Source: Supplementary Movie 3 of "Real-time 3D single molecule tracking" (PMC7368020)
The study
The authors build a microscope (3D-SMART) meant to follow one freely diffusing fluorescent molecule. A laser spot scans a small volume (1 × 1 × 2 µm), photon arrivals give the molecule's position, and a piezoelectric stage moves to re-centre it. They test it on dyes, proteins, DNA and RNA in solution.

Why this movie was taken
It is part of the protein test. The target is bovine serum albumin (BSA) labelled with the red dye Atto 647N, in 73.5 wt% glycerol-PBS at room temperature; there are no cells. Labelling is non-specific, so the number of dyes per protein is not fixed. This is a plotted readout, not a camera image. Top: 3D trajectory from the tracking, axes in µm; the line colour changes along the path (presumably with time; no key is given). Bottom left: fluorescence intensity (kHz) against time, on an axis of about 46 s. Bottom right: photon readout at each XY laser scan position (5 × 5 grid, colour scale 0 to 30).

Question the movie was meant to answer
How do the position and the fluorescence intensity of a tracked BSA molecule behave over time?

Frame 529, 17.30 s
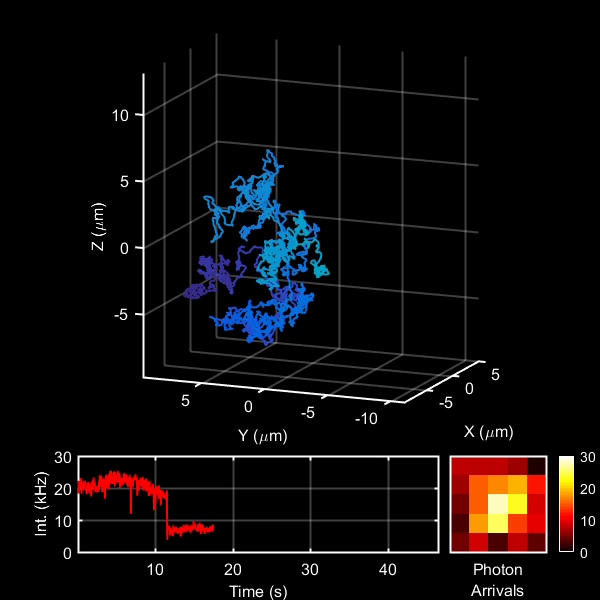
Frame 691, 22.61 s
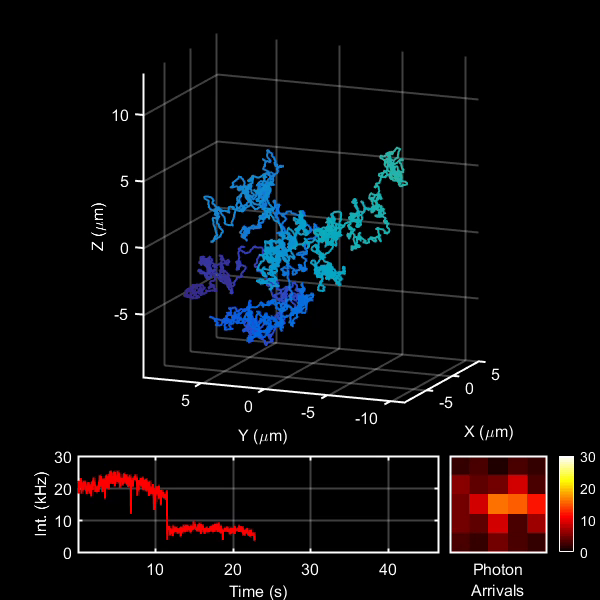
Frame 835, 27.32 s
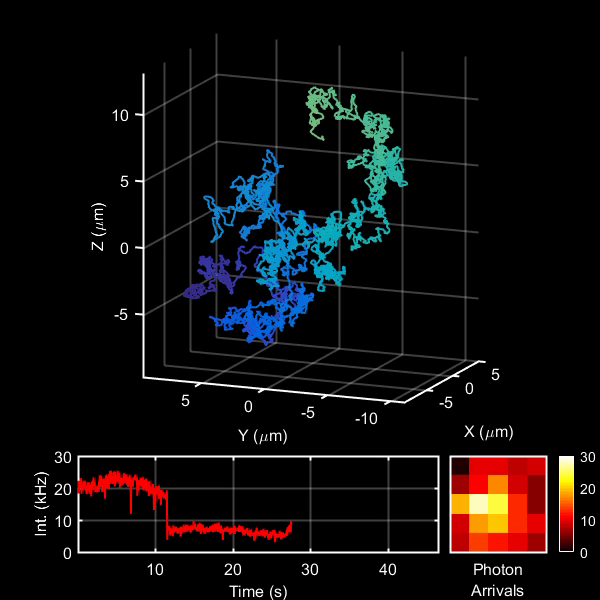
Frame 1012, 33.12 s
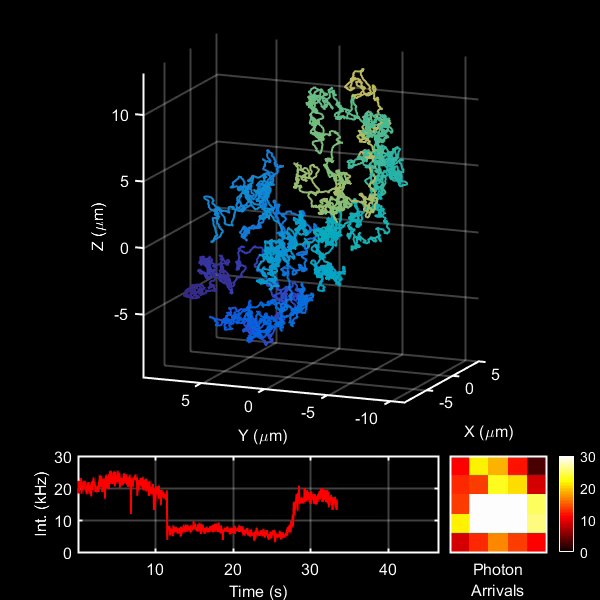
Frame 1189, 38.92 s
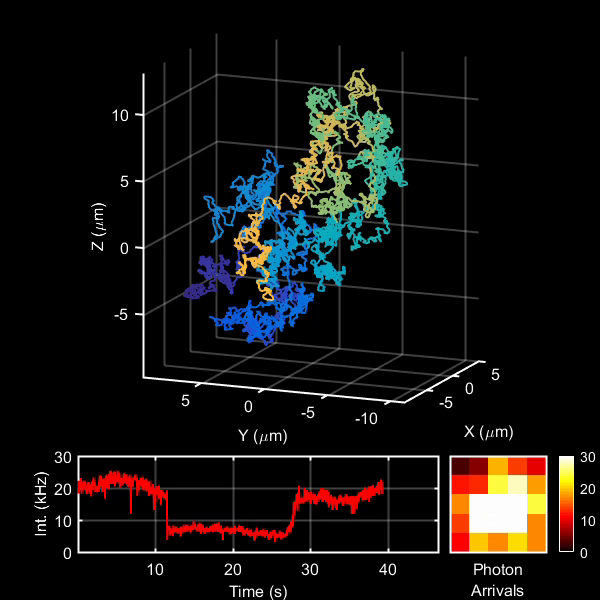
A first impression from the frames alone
Recovery is a slow ramp, a jump and a possible overshoot, unlike the abrupt loss; this could be a second albumin arriving. Seen: the loss takes about 0.1 s. The return instead creeps from about 6 to 8 or 9 kHz over roughly 0.6 s, jumps to near 15, reaches about 20 near 28.4 s, then settles near 16 to 18 kHz. The path is still low, so the depth effect does not predict this last fall. Inference: a single dye switching should not ramp for half a second. At about 2 µm²/s, crossing roughly 1 µm takes about 0.25 s (x²/2D), so a brighter albumin diffusing into the 1 × 1 × 2 µm scan volume could ramp the signal, take over tracking without a visible path jump, and briefly add to the dim one before that leaves. Earlier notes used rapid parting of two albumins as evidence against takeover, but the ramp and overshoot have about the timescale such an encounter would give. The match to the earlier brightness at each depth still favours one albumin, so this stays open.

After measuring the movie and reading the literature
Dim albumin brightens slowly, then snaps back
In one recording, a tracked dye-labelled albumin that had lost about two thirds of its light brightened gradually for nearly a second before snapping back to its earlier brightness, which fits its own dyes recovering better than a second albumin drifting in, although the decisive test needs raw data.

The test that would settle this, counting emitters through the ramp from raw photons (antibunching, lifetime or two-emitter fits), cannot be run on a plotted movie. What follows concerns one event in one trajectory.

An albumin carrying Atto 647N dyes is followed for 46 s. At 11.5 s it loses about two thirds of its light; near 27.6 s it regains it. The first reader saw a slower return than loss and proposed that a second, brighter albumin had drifted in.

The ramp is real. From about 26.7 s the signal climbs from 5.2 to about 8 kHz, in the plotted line and, independently, in the photon grids. Movement towards the coverslip predicts only 5.1 to 5.6 kHz. Corrected for height, nine successive samples lie 1.18 to 1.67 times above the dim level, the last six all above 1.2; the earlier dim period has no run above 1.2 longer than two. The main rise takes no more than 0.1 s, just like the loss. The overshoot does not survive: the smoothed trace stays at or below the brightness normal for that height.

Does a ramp mean a newcomer? The timescale argument points the other way. The tracker follows the resident, so the two molecules' diffusion adds and the approach should be brief (inference). In 0 of 2,576 simulated takeovers, and 0 of 1,150 with wider focus or slower molecules, did the raised foot last five samples; here it lasts six. The detector recovers ramps injected into a single emitter. After recovery the molecule has 0.97 of its former brightness at matched height, and the projected path does not jump.

Several results weaken this. The simulation rests on assumed focus and feedback values. Encounters are not rare at 2-5 pM: I estimate 0.5 to 1.2 during the dim period. The first bright grid is off-centre and broad, though a model-free measure ranks it seventh of 302. The centred shape of the extra light is too imprecise to exclude an emitter displaced in Z. The brightness match could arise by chance perhaps one time in four, judging from the paper's histogram for another dye. I leave takeover at about 10%.

The paper presents this movie as blinking on a doubly labelled albumin; its supplementary trace is another molecule, with mostly abrupt returns. It does not mention the ramp in what I read. Non-binary blinking of single dyes is already described. What remains is small: a single partly gradual recovery, most simply from the albumin's own dyes, with its mechanism untested.

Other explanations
1. SECOND ALBUMIN TAKES OVER (about 10%). For: at 2-5 pM my Smoluchowski estimate (4*pi*D*R*c, D_rel ~3 µm²/s, R ~0.7 µm) is 0.03-0.08 encounters/s, so 0.5-1.2 in the 16 s dim period: encounters are not rare. At jump frame 844 the fitted pattern is displaced 0.95 grid units, the largest of 288 bright frames compared, and wide (1.49). Widths in the 6 frames after the jump exceed all 90 runs between 28 and 37 s. Against: a model-free centroid ranks frame 844 only 7th of 302; 7% of runs over the whole bright period are as wide; the ramp is longer than any of 3,726 simulated takeovers; brightness match (moderate); no step in the path.

2. DEPTH EFFECT ALONE (<1%). The fall in height predicts only 5.1 to 5.6 kHz; the trace reaches 8 and then about 16.

3. TRACKING OFFSET in Z that corrects itself (about 3%). For: a Z offset lowers signal without XY displacement; no Z scan data are plotted, so it is not directly testable. Against: the dim state holds a near-constant ratio over ~13 µm of height with normal mobility and near-normal pattern width.

4. PLOTTING / SMOOTHING ARTEFACT (about 1%). Against: the per-frame photon grid shows the same ramp; the loss, in the same plot, has none.

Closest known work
Nearest: PMC7368020 (source, opened in passages and figures): same BSA-Atto 647N blinking in the same instrument. Differs: describes a doubling where this movie shows about threefold, and does not mention a ramp.
PMC10821931 (opened, passages): single rhodamine-type dyes blink in a non-binary way, e.g. 5 and 7 distinct intensities in two traces. Same: intermediate levels are ordinary. Differs: other dyes, not freely diffusing, no multi-dye protein.
PMC6695621 (opened, passages): review of real-time 3D tracking with a lifetime-switching trace; nothing on takeover in the passages returned.
PMC11729782 (opened, passages): warns that missing context on neighbouring molecules can mislead; no such trace.
PMC6414729 (not opened, abstract only): trapped phycobilisomes with discrete quenched states.
What is left as new: one ~0.9 s partial recovery before full recovery on a freely diffusing multi-dye albumin; n=1.

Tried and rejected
Censored Gaussian fits to the clipped grids: the displaced, broad jump frame looked like a second emitter, but a model-free centroid ranked it 7th of 302. Post-jump width is high against 28-37 s (0 of 90 runs) but not against the whole bright period (7%). My first takeover simulation counted the foot against a threshold below its own baseline and gave a false match; corrected in a check. A very-slow-diffusion run intended as a positive control gave no long foot, so ramps were injected into one emitter instead. Regressing path steps on grid displacement gave r = 0.42 and 0.12, so takeover direction could not be tested. Frames 842-843 are not available. The automated trace comparison across the other movies failed part-way and was replaced by inspection.

